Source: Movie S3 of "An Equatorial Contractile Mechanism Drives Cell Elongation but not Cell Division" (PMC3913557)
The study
The authors examine the actin and myosin network in notochord cells of live embryos of the sea squirt Ciona intestinalis. These cells no longer divide. They are roughly cylindrical, sit in single file in the tail, and lengthen along the anterior-posterior axis of the embryo.

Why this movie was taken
It is part of the description of actin behaviour in normal elongating cells. One notochord cell expresses lifeact-mEGFP, a small peptide probe that binds the cell's own actin filaments (greyscale, brighter where there is more labelled actin). Each frame is a maximum projection of 5 confocal planes, 0.5 µm apart, taken from the basal surface (the outer side wall of the cylinder) to avoid cytoplasmic signal. The cell's long axis runs left to right; its two ends, called lateral domains, touch neighbouring notochord cells, and the equator lies midway between them. One stack every 6.6 s for about 3 min; a clock is printed in the frames. There is one panel and no scale bar; exact embryo age is not given for this movie.

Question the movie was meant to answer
How are actin filaments at the basal cortex arranged, and do they change position or orientation over time?

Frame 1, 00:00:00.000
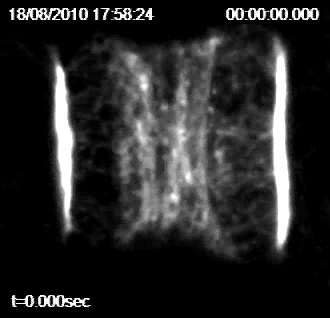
This notochord cell has to lengthen along the tail without dividing. At roughly constant volume, it can do so by squeezing its girth, so circumferential tension in its basal cortex would push its two ends apart. Work on Ciona notochord describes an equatorial actomyosin belt at this stage, resembling a cytokinetic ring; in dividing cells, such rings gather filaments by local assembly, by cortical flow toward the equator, or both. The movie asks which behaviour the basal filaments show: whether they stay put, travel or rotate.

At the start the belt is already built. Lifeact marks several roughly parallel bundles crossing the middle of the cell perpendicular to its long axis, with brighter foci along them where filaments are probably denser or cross-linked. The belt is broad and loosely woven, with gaps between bundles, rather than one tight cable. On either side the cortex carries only a sparse mesh of thin filaments, some running lengthwise, such as the short strand between the belt and one end. The lateral domains hold the most intense actin, as expected where neighbouring cells adhere, though these edges are saturated and cannot be compared quantitatively. The basal outline dips slightly at the belt, consistent with equatorial tension, but one frame cannot show contraction or flow.

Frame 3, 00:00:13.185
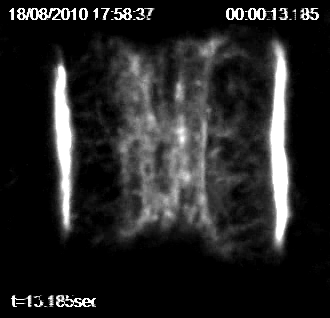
Actin outside the belt is already moving toward the equator from both sides, while the belt keeps its place and is remodelled within seconds. The two lateral domains shift slightly together, which is drift of the whole cell. Measured against them, the sparse cortical strands approach the belt at about 4% of cell length per minute on one side and 7% on the other, and actin at the equator hardly moves. Converging motion of this kind is what cortical flow would produce, though 13 s is a short sample.

Inside the belt several lifeact foci fade or spread, notably the bright one in the bundle on the far side of the equator and another near the lower margin, while foci in the central bundle persist. One edge bundle becomes a thinner, straighter line, probably as filaments align under tension or new ones join it. Filament turnover would explain the fading, though slight movement out of the shallow imaged layer could contribute.

Beside the belt, the short lengthwise strand reaches its edge by 6.6 s, then dims, and a blob next to it resolves into a small oblique rod, the first hint of reorientation. The girth shows no measurable constriction.

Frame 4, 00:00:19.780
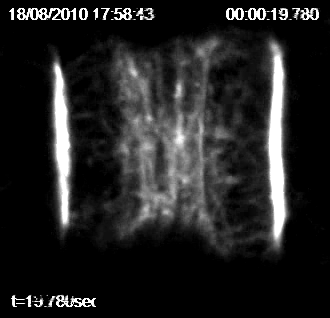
The cell keeps reworking its basal actin locally over this single 6.6 s step, in which drift of the whole cell dominates, so inward flow cannot be judged from it alone. With the drift removed, thin strands on one side still lie nearer the equator than before. On the other side, two faint lengthwise strands beside the belt become shorter, brighter patches almost where they were. Actin is probably bundling or assembling there while other parts of each strand disassemble, so shape change can mask movement over so short a time. The small oblique rod fades into a weak, bent strand, so its earlier hint of reorientation remains unconfirmed.

Within the belt, one focus on the central bundle persists while its neighbours dim, and the thin edge bundle stays straight and continuous. That fits a structure whose filaments are exchanged or regrouped while its transverse alignment lasts. Its girth still shows no measurable constriction.

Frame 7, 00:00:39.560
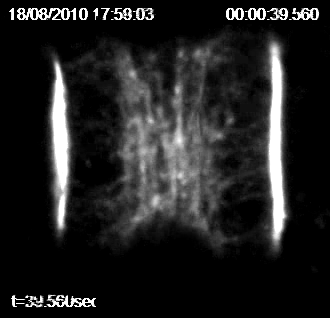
The cell is drawing cortical actin toward the equator from both sides while turning it over on the way. The lateral domains hold their spacing, yet the cortex outside the belt moves inward at about 5% of cell length per minute on one side and 8% on the other, and more slowly at the belt edges. The clearest case is one of the two short patches beside the belt, which brightens and travels about 3% of cell length toward the belt edge between 20 and 40 s. The other patch shrinks to a compact tip by 26 s and is gone by 33 s without moving, as local disassembly would produce. Where it lay, thin strands now run lengthwise and slightly obliquely between belt edge and lateral domain, bordering an actin-poor gap.

Inside the belt, the central bundle becomes more continuous, while the formerly straight edge bundle dims and partly frays into finer lines, so bundles last only tens of seconds even though the transverse order persists. Near the lower margin, a lengthwise bridge between bundles gives way to one bright focus, probably by local contraction or re-bundling. The outline there looks slightly more indented, which is suggestive of constriction but could be actin leaving the imaged layer.

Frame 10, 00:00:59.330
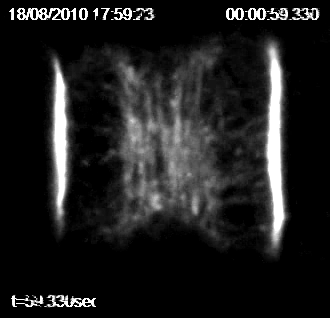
The cortical flow now delivers actin to the belt edge. The remaining patch keeps moving inward and dims as it goes, and by about 53–59 s it lies at the edge of the belt and can no longer be told apart from it. Nearer the upper margin on the same side, a bright spot spreads into a thin transverse strand that advances about 4% of cell length toward the belt. A new spot closer to the lateral domain, present from 46 s, drifts the same way more slowly. Flow and turnover therefore act together: filaments move inward and are partly disassembled before or as they join.

On the opposite side, a faint lengthwise strand spans the gap between lateral domain and belt at 53 s and has largely gone by 59 s, while a short oblique spur appears at the belt edge, probably brief bundling.

In the belt, the central bundle's bright foci weaken: one resolves into two before dimming, another blends back into the line. A short transverse rod brightens near the lower margin, beside a focus that persists throughout. The belt looks more diffuse, partly perhaps from bleaching or a shift of the imaged layer, since the visible outline narrows at the equator and away from it alike. The girth therefore gives no clear evidence of constriction.

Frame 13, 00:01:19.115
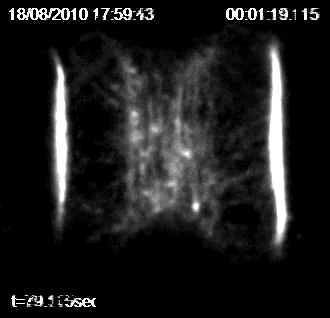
The belt is gathering some of its actin into compact foci while the cortex on both sides keeps flowing toward it. The flow runs at about 3% of cell length per minute on one side and 5% on the other, slows at the belt edges and nearly stops at the equator, so actin is being compressed into the belt. A small spot outside it, dim at 72–79 s but still present, has moved slightly inward.

The short transverse rod near the lower margin condenses by 66 s into a rounder focus that brightens by 79 s, with a thin line trailing from it along the belt. A second focus appears beside the central bundle by 66 s and stays put. Local contraction by myosin, cross-linking or new assembly could each produce such foci; lifeact alone cannot separate them. Meanwhile, the neighbouring lower-margin focus, previously persistent, dissolves into diffuse signal, so even long-lived concentrations are temporary.

Outside the belt, a lengthwise strand bordering the actin-poor gap disappears. A slightly oblique strand is clear at 72 s, linking belt edge to lateral domain, then weakens a little, probably through brief bundling. The belt keeps its position, width and transverse order, with no measurable further constriction.

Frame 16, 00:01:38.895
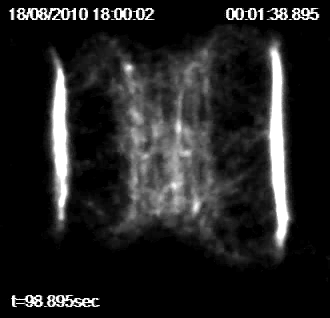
The belt is loosening some actin foci and building others while its outer bundles are carried inward. On one side the outermost bundle has moved steadily toward the equator and its inner neighbour hardly at all, so the space between them has shrunk from about 8% of cell length at 20 s to about 5% now. Cortex outside both edges still converges, at about 5% of cell length per minute on that side and 2% on the other.

The bright focus near the lower margin stays compact until 85 s, then dims and draws out into a short, near-transverse rod, reversing its earlier condensation almost in place. Meanwhile the central bundle gains a focus by 92 s, and another brightens at the belt's upper edge. This suggests local assembly or contraction followed by release, though myosin activity is not visible.

Actin also changes orientation locally: the focus beside the central bundle goes from oblique to a short lengthwise rod, perhaps cross-linking neighbouring bundles. Outside the belt, the oblique strand becomes slightly steeper and fainter, through either pivoting or replacement by a neighbour.

Fine transverse bundles are clearer by 99 s, so the earlier diffuseness was not mainly bleaching. The visible outline widens again, at the equator and elsewhere, which points to the imaged layer shifting back rather than to a change in girth.

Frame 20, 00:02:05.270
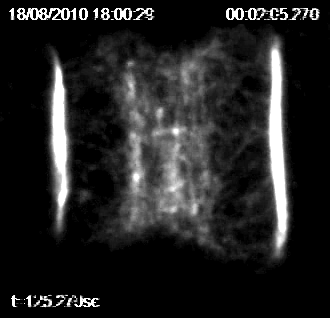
The belt is re-sorting its filaments, turning two neighbouring bundles at one edge into a single stronger one and building a lengthwise link across its middle. The outer bundle, still carried inward, brightens from 105 s, and the line just inside it is lost by 112 s. The two have probably merged, though disassembly of the inner one plus assembly along the outer would look much the same. A focus on the strengthened edge bundle brightens through 119 s, and an actin-poor gap opens between it and the central bundle.

The central bundle's upper focus persists, but the thin transverse line above it fades and a lengthwise bridge extends from it by 119 s, clearer by 125 s. This is probably new assembly or cross-linking, since no strand is seen rotating into place. The short lengthwise rod nearby rounds up by 112 s and is gone by 125 s, while another focus peaks at 119 s and then dims.

Outside the belt, the oblique strand brightens briefly at 105 s and then fades, while the surrounding cortex on both sides keeps moving inward at about 4% of cell length per minute. Individual strands are thus short-lived within a sustained flow. Girth shows no clear change.

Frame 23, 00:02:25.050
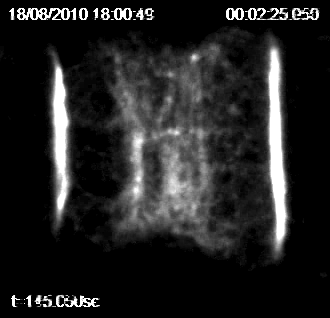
The belt is changing the orientation of part of one edge bundle, against the general inward flow. The upper half of the strengthened bundle was already tilted about 11° from transverse; it reaches about 15° by 131 s and keeps roughly that tilt to 145 s as its upper end spreads toward the nearby lateral domain. The lower half stays straight and bright. The lateral domains barely move, so drift does not explain this. Cortex outside both belt edges still moves toward the equator, at about 3% of cell length per minute, so flow does not push the bundle outward either. Near the margin a new oblique strand appears farther out while an old focus is still in place, so addition or replacement of filaments probably contributes more than rigid pivoting.

The lengthwise bridge from the central bundle reaches the edge bundle by 145 s, close to the bend. It could be pulling that point inward, although the bend began before the link was visible. Nearby, a small focus draws out into an oblique strand, and the edge bundle's focus becomes two.

Outside the belt, the earlier oblique strands fade, and a new spot appears beside the opposite edge by 145 s. Girth shows no clear change.

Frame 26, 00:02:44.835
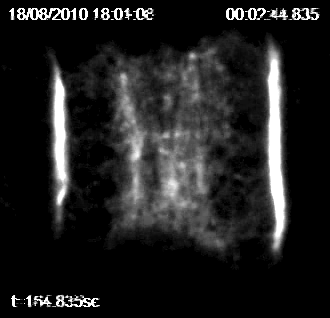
The edge bundle has stopped splaying and its bend is starting to relax while its actin is redistributed. The oblique upper half becomes denser and more continuous, with a bright tip from 151 s. Its tilt falls from about 16° to 9° as that upper end moves slightly inward and the straight lower half stays put. This agrees with the flow of the surrounding cortex, which could be carrying the splayed part back, though replacement of filaments remains possible. Meanwhile the lower half thins and dims, losing its two foci, and a new focus forms just below the bend by 158 s, by local assembly, re-bundling or a shift of actin along the bundle.

The lengthwise bridge weakens next to the edge bundle and by 165 s is reduced to separate foci. The bend loosens over the same period, so an earlier pull by the bridge is possible but not shown.

Elsewhere in the belt, the oblique strand rounds into a blob by 158 s and then dims. The opposite edge bundle sharpens in its lower part and moves slightly inward, and the spot outside it travels toward it by about 2% of cell length. Cortex on both sides converges at about 4–5% of cell length per minute. Girth shows no clear change.

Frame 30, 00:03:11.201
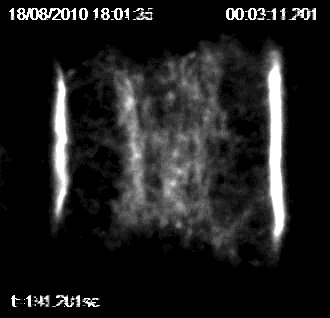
The edge bundle is losing its bend and re-forming as one continuous, slightly tilted cable. Its upper half straightens a little further while its lower half thickens and tilts to match, so both lie about 6° from transverse by 191 s. The bright upper tip is gone by 178 s, and a new focus forms farther down the oblique half at 184 s and brightens. The focus below the bend brightens at 184 s, then dims. Replacement or re-bundling of filaments, together with inward flow of the upper half, fits this better than rigid rotation. The lengthwise bridge has dissolved into diffuse actin.

In the central bundle, the large lower focus breaks into smaller ones, while a small focus nearby persists. Outside the belt, a bright spot and neighbouring strands beside the opposite edge continue toward the equator, and a fresh oblique strand near the lower margin by 191 s is too new to follow.

Across three minutes cortical actin converges on the equator from both sides, at about 4% of cell length per minute outside the belt, 1–2% at its edges and essentially zero at its centre. The belt neither narrows nor brightens steadily, so actin is probably disassembled there about as fast as it arrives. Neither girth nor the spacing between lateral domains clearly changes, so elongation is probably too slow to resolve here.

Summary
The notochord cell keeps a broad equatorial actin belt in its basal cortex while cortical actin flows toward it from both sides and its bundles are continually rebuilt. Such a belt could squeeze the girth and so lengthen the cell, but neither myosin nor tension is visible here. The belt is already present at 0 s. Outside it, actin moves inward throughout, at about 4% of cell length per minute on average, slowing to 1–2% at the belt edges and to nothing at the equator. One patch travels from 26 s and reaches the belt edge by 53–59 s; another disassembles in place by 33 s. Between 66 and 99 s, a rod near the lower margin condenses into a bright focus, then draws out again. By 112 s an inward-moving edge bundle has probably merged with its neighbour, and a lengthwise bridge grows from the central bundle. The edge bundle's upper half is most oblique at 131–151 s, then relaxes; by 191 s the bundle is a continuous, slightly tilted cable. Girth and lateral-domain spacing do not clearly change, so elongation is probably too slow to resolve in three minutes.

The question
Arrangement is clear: transverse bundles form an equatorial belt flanked by a sparse mesh with lengthwise and oblique strands (0, 39.6 and 79.1 s). Filaments do change position: strands, spots and outer bundles converge on a stationary equator, in every stretch long enough to measure. Control notochord cells in later work show the same two-sided flow, which slows when myosin is inhibited (PMC4612727). Local orientation also changes, best seen when half the edge bundle reaches about 15° from transverse (131–151 s) and then eases into a tilted cable (191 s). Whether the same filaments pivot or new ones replace them is unresolved. Because the belt neither narrows nor brightens steadily despite the inflow, actin is probably lost there as fast as it arrives; a 90 s turnover time measured by photobleaching in such cells fits this (PMC4612727).

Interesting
1. Actin foci condense and then loosen almost in place (66–99 s). This could reflect pulsed myosin contraction or cycles of assembly and disassembly. The change is clear, its cause is not, and one cycle does not establish a rhythm. Test: image myosin light chain with lifeact at 1–2 s intervals, with and without myosin inhibition.

2. The edge bundle bends near where a lengthwise bridge later meets it (131–145 s). Bridges may transmit tension between bundles, perhaps through cross-linkers such as α-actinin. Confidence is low, because the bend precedes the visible contact, and its later relaxation could come from the inward flow. Test: cut bridges by laser and measure recoil; perturb α-actinin.

3. Rounded actin-poor areas persist beside the belt (39.6 and 79.1 s), and faint arcs bulge at the upper margin outside it (79.1 and 145 s). They could be thin cortex, or small blebs where cortex detaches. Confidence is low, since curvature and focal depth could mimic both. Test: co-image a membrane marker in deeper stacks.

